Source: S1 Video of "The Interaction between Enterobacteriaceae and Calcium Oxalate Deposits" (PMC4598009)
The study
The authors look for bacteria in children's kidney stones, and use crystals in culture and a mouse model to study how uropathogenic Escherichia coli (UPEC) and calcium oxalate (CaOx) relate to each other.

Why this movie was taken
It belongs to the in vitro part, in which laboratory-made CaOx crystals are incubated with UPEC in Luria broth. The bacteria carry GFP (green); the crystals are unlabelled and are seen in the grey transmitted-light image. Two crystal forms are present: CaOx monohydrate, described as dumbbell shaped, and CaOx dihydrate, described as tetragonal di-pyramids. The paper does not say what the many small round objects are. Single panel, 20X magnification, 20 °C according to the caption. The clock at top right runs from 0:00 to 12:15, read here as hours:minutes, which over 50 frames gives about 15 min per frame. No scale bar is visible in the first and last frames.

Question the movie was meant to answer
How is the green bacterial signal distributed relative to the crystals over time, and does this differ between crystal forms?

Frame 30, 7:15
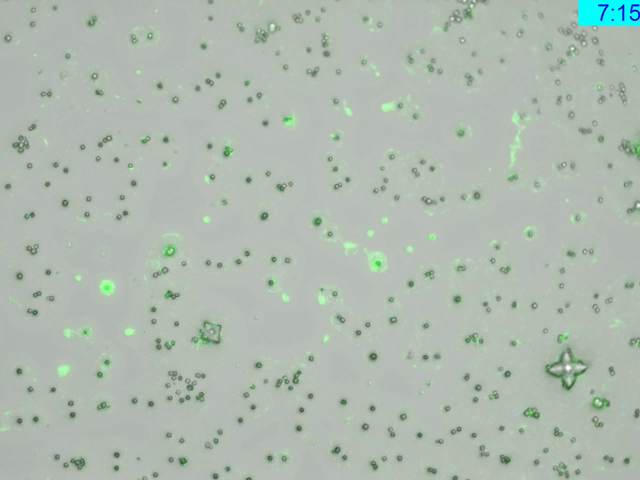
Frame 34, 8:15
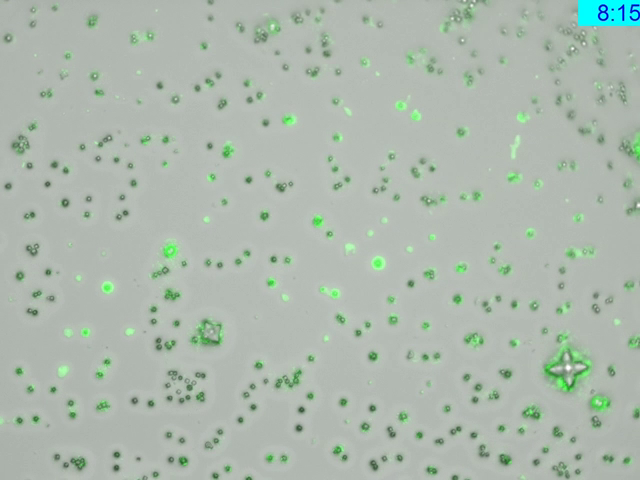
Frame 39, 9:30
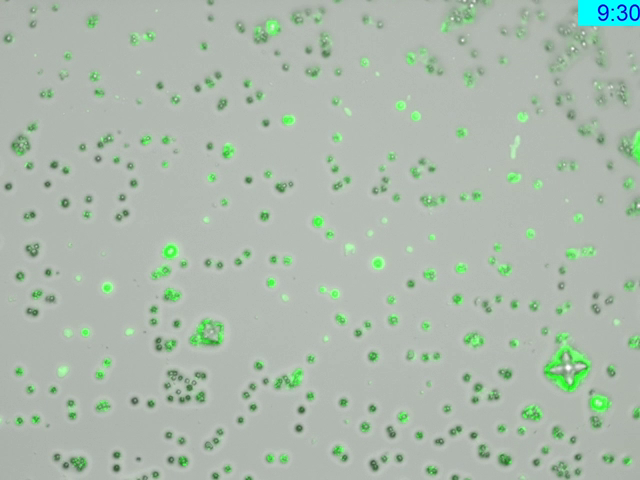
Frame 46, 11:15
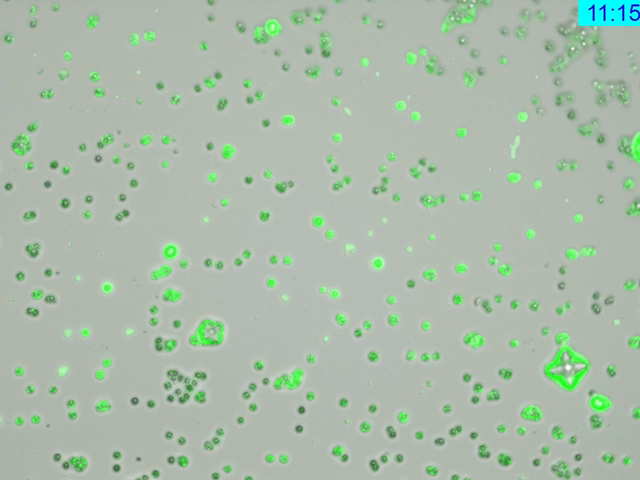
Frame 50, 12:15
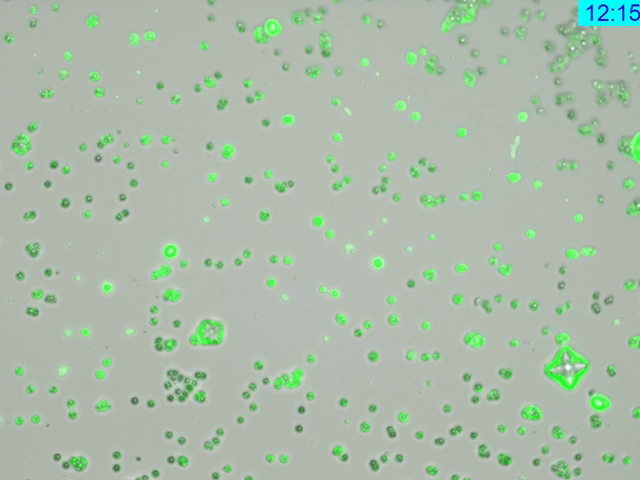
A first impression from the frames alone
Bacterial coat fills the crystal's notches and ends in nearly straight lines between the arm tips. Frames: a diffuse halo tightens from about 7:30 to 8:45 into a diamond-shaped GFP mass joining the four tips. It then brightens without growing beyond them, and its sides draw slightly inward. Inference: a meniscus pinned on the tips sets the colony boundary, so crystal shape would set how many bacteria it traps. Branched dihydrate would then hold more cells than smooth forms for geometric reasons. A biofilm limited by matrix or nutrients could also stop there, but straight tip-to-tip edges fit it less well.

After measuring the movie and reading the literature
Bacteria gather around crystals as liquid retreats
Late in this movie the liquid appears to dry into shrinking collars around the crystals, and on the one fully visible star-shaped crystal the glowing bacteria end up filling the gaps between its arms, which could be liquid gathering them as well as bacteria growing there.

Between about 7:15 and 8:15 green bacteria fill the notches of the single fully visible star crystal. The coat then brightens while its outline shrinks from 1391 px (frame 35) to 1244 px (frame 50), near the crystal's 1196 px envelope. That part of the reader's account is real, for 1 of 1 star. Its sides bow outward, not inward. A control weakens the shape argument: a simple dilation of the crystal fits the coat better than the envelope at frames 35 and 40; the envelope wins only narrowly at frame 50. Across 27 larger objects, coats are no more convex than dilation predicts (16 of 27).

The liquid explanation stands on the grey image. Dark patches open between crystals at frames 28-30, merge, and leave bright-rimmed collars that shrink onto objects. The grey step reaches outer rings before inner ones in 149 of 210 testable objects, the reverse in 50; frames 2-24 give 1 testable object. The step is small, two to three grey levels, but a uniform brightness drop would not arrive later nearer the crystals. The star and the square dihydrate have collars of their own. Meanwhile free bacteria condense, and 14 of 17 interior deposits off crystals show no object beneath. Distant green falls from 44% to 3% of the total.

That is how a thin film breaking up would look. Drying is inferred: no text mentions it. Whether the film moved the bacteria is less certain. Green usually rises before the local front arrives (127 of 188 objects), and the timing link fades to 0.14 (p=0.06) once crystal size and catchment are removed. Green also rises more than free cells can supply, so growth, focus or display must contribute. Pinning at the tips is untested. The idea that branched crystals hold more bacteria is unsupported.

The paper's caption reports dihydrate being surrounded hours after monohydrate, while Fig 3 shows a dihydrate at 12 h with only scattered cells. Film retreat could explain this contrast, but conditions differ. Receding films that leave pinned droplets around bacteria and inert beads are already published (PMC6824842). What remains new is their probable action around stone crystals in one movie. The value is a caution: late coating here should not be read as crystal affinity without a sealed, submerged control. Re-flooding and inert crosses would decide it.

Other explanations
1) Growth or biofilm on the crystal gives a thick coat like a simple dilation, later compacted. For: dilation fits the star better than the hull at f35 and f40, and fits the 27 objects equally well; green rises more than free green falls; rise usually precedes the local front. Against as sole cause: outline shrinks while brightening, contracting grey collars, crystal-free discs. Sole cause of outline 20%; contributor to brightness 65%. 2) Specific CaOx adhesion or chemotaxis. For: some green on objects before f27; Fig 3 monohydrate. Against: condensation off crystals. Main cause of outline 8%. 3) Optics or display. For: small grey step; clipped compressed overlay; frame-median green drops 9 to 7 at f31, which explains the one-frame jump; isolated objects darken. Against: ordered inward travel and irregular holes absent from f2-24. Full explanation 7%. 4) Liquid held along arm sides, not tips: inseparable in 2D. 5) Branched form holds more: not supported; gain per area 122 star, 94 square, 171 compact object, small-object median 79.

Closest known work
NEAREST: PMC6824842 (Grinberg 2019, opened): a receding thin liquid front leaves microdroplets pinned around bacteria and aggregates, and inert 2-um beads do the same. Same: inferred mechanism and time-lapse signature. LEFT AS NEW: only its probable occurrence around faceted CaOx crystals, with one star whose coat ends near the arm envelope. PMC8076497 (review, opened): extends that to 13 species. PMC4725831 (opened): capillary pinning immobilises bacteria on rough porous surfaces. PMC6848068 (passages): E. coli flagella and CaOx; no capillary collection in passages found. PMC9689598 and PMC5462744 (not opened; abstracts): E. coli on CaOx growth/aggregation. Searches returned no paper on capillary collection by CaOx.

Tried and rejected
Inward-bowing sides: contradicted. Convex filling as a field-wide rule: the first test (coat vs bare object, p=0.003) fails against equal-area dilation (16 of 27, p=0.63) and is withdrawn. Branched crystals hold more: not supported. Film timing drives green timing: weak; partial rho 0.14, p=0.06 with area and catchment removed; object area predicts onset equally well (rho 0.31-0.36), and local free green predicts gain weakly (rho 0.36). "Tenfold" green rise: depends on offset, 2.7-11-fold. Thirty object-free deposits: included unmapped top-edge objects; 17 interior, 3 of which had a dark object. Texture-based dry area: uninformative. Isolated-object profiles: dominated by object darkening, no clean moving band. Mean-subtracted front test: no usable amplitude.

